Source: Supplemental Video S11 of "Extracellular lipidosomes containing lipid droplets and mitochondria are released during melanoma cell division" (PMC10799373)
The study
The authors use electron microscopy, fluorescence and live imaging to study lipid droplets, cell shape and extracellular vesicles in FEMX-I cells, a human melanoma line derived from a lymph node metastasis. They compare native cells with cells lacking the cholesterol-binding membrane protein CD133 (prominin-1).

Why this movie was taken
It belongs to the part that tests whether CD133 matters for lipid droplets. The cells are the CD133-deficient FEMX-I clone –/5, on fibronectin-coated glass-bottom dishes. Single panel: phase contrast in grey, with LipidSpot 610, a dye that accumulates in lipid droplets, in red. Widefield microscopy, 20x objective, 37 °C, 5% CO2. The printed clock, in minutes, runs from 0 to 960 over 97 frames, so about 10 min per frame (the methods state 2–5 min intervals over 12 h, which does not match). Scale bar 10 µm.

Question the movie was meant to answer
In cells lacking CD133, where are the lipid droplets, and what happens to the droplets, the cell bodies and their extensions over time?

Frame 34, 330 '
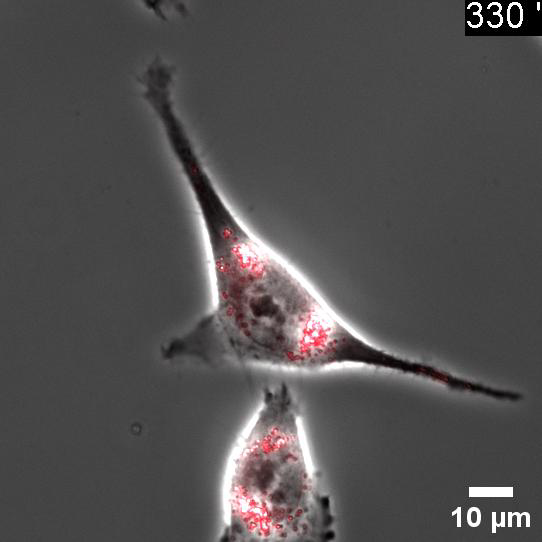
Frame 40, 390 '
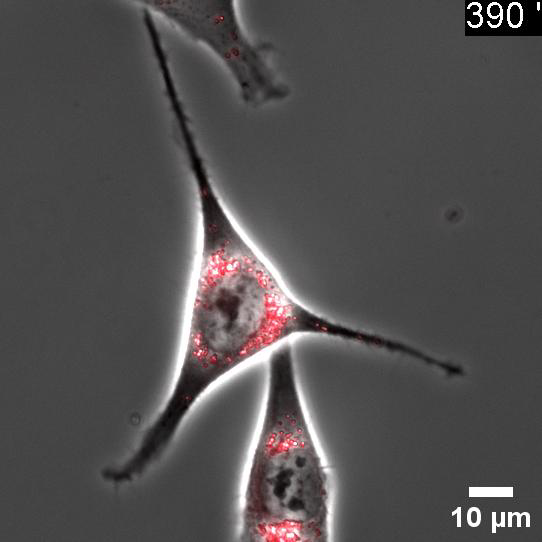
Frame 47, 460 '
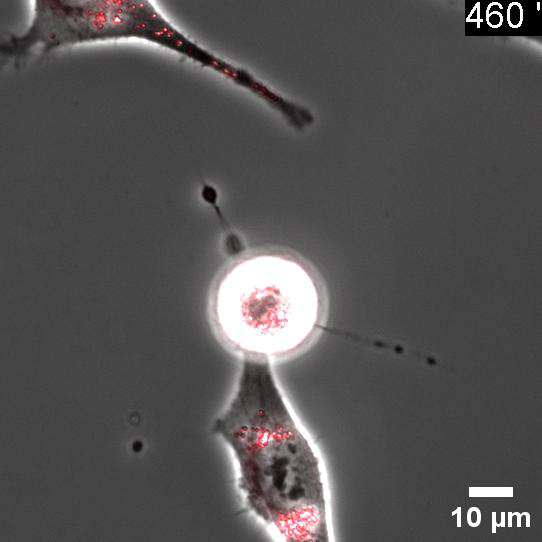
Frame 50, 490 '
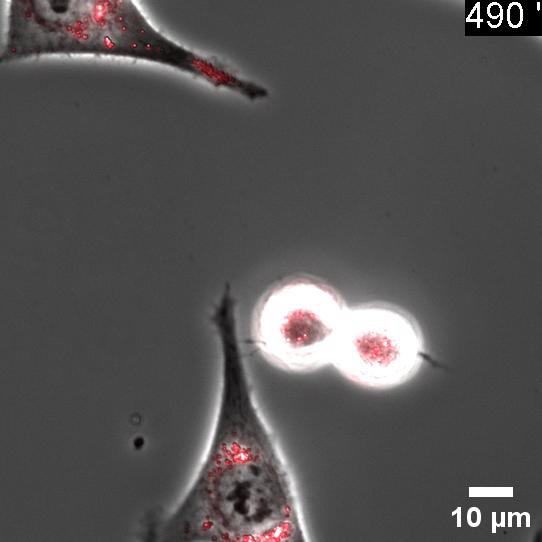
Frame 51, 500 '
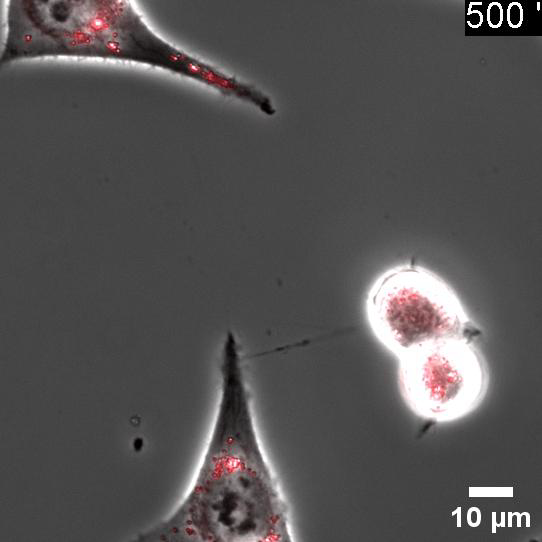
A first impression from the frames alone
A rounded, dividing cell travels about 40 µm and stops at the anchor of its own pre-mitotic arm. Seen: the round cell shifts about 8 µm toward the side fibre between 430 and 460 min. It moves about 17 µm more by 490 and about 19 µm more by 500, during and just after cleavage. The fibre's far end stays within a few µm of the old arm tip. The pair reaches that site, stops there and respreads there by 520. Known: mitotic retraction fibres usually hold a cell in place and orient its division. Inference: uneven fibre loss (lower one lost, upper one shortened, side one kept) turned the last fibre into a tow line, so the mother's last adhesion chose where the daughters settled. The final division axis does not follow the fibre, so towing and orientation may be separate. A push or release from the neighbour, or early traction by the daughters, could also contribute. This is one event.

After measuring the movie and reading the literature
One dividing cell moved to its old anchor
In one of four divisions that could be scored, a melanoma cell still joined to the dish by a thin thread moved about 44 µm along it and its daughters settled at the thread's anchor, but whether the thread pulled it was not tested and other dividing cells also moved without a visible thread or past their anchor.

The cause was not tested: no fibre was cut, no force measured, and frames are 10 minutes apart. The one comparison possible, whether round cells move without a fibre, came out partly against the claim.

What is seen is solid but is one event. A tripolar CD133-deficient melanoma cell rounds up with three thin fibres. The lower breaks, the upper is drawn in, the side one persists. Between 440 and 500 min the cell, then its daughter pair, moves 44 µm, almost all along the side-fibre direction and at most 6.4 µm across it, while a shed blob stays within about 2 µm. The fibre's far end is fixed to 470 min as its beads move inward about 8 µm. One daughter lands about 3 µm from that end and the pair spreads there.

Three details narrow the reader's tow line. The first 10 minutes go off-axis, towards the upper fibre, and there is a pause at cleavage onset, so only about 6 µm is covered before cleavage. Most travel comes later, leading daughter first, sister last. And the division axis does match the fibre at 480-490 min (18° and 13° against 20°), turning away only on arrival. I therefore favour early migration of the leading daughter along the fibre over passive pulling, as inference. The neighbour's tip also changes shape as contact is lost, so release may contribute.

Counts limit the claim. Only 1 of 4 scorable divisions settles at an old anchor. In the second division of the same movie the leading daughter starts on the fibre line, but the presumed same daughter is next seen about 19 µm from the anchor, with the remnant left on the dish. In native cells, S3's pair moves 7-12 µm while round with no visible fibre, and S5's ends within 2 µm of its start. A third division in this movie is cut by the frame and may follow another arm. No native cell with one lasting fibre exists here, so CD133 cannot be judged.

The paper prints this cell, displaced, in Fig. 10D but marks only retraction and the vesicle; Figs 3 and 4 show tethers and their loss; the passages read do not mention the movement. That fibres guide daughters back to the mother's footprint is known. The distance and single end point are the new part: a case of a known kind, worth faster imaging and fibre cutting.

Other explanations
1. Movement of weakly attached daughters (blebbing, cytokinetic push, convection), landing near the anchor by chance: 0.25. For: S3, 7-12 µm while round with no visible fibre; 2nd division, presumed leading daughter moves 29 µm in 10 min, 19 µm of it across the fibre line, ending about 19 µm from the anchor with the remnant left on the dish. Against: in the 1st cell, along-fibre travel from 460' with at most 6.4 µm across, ending about 3 µm from the tip.
2. Neighbour push or release: 0.1 as main cause, 0.4 as contributor. For: the cell touches the neighbour's tip until about 480', and this tip changes shape and extends upward by 490' as the pair leaves, so release of a contact is plausible. Against: a thread still links the neighbour and pair at 500', and release alone does not explain the end point.
3. Drift, splice or mistaken identity: under 0.03.
4. CD133 loss as cause: cannot tell. One clone, one event, no native cell with a single lasting fibre.

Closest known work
PMC7614879 (opened in passages), Ganguli et al. 2023. Same: it states that retraction fibres are tethered at their tips, keep a memory of interphase shape and guide daughters as they respread into the mother's footprint (citing Dix 2018, Lock 2018 and Mali 2010, which I did not open); Ras severs fibres, alters orientation and increases displacement. Different, and what is left as new here: the whole pair travelling about 44 µm to a single old arm tip, in one cell.
Not opened, abstract openings only: PMC4910015, edge retraction and fibres correlate with spindle axis; PMC6597755, fibres guide spindle movements; PMC7521479, fibres as orientation cues; PMC10104879, mitotic cells reduce ECM adhesion and strengthen adhesion to neighbours. These concern spindle position or adhesion, not transport of the cell.

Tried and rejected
Drift or splice. Fibre tip sliding with the cell (fixed to 470'). 'The axis ignores the fibre' (true only at 500'). A general rule that dividing cells go to their last fibre: 1 of 4, rejected. A steady reel-in while round: rejected, since 450' is 4.5 µm off-axis and 470' shows a pause. The 3rd division as a counter-example: it moves about 13 µm away from its upper fibre, but a lower-right arm is visible at 650-660' and leaves the frame, so it may equally be following that arm; centres from 670' are cut by the frame edge, so not scored. The earlier statement that the neighbour does not move: withdrawn, as its tip changes shape. Limits: S3, S4 and S5 segmentations include the halo; the 2nd cell's centre at 600' is estimated by eye because the body is cropped, and its identity is presumed.

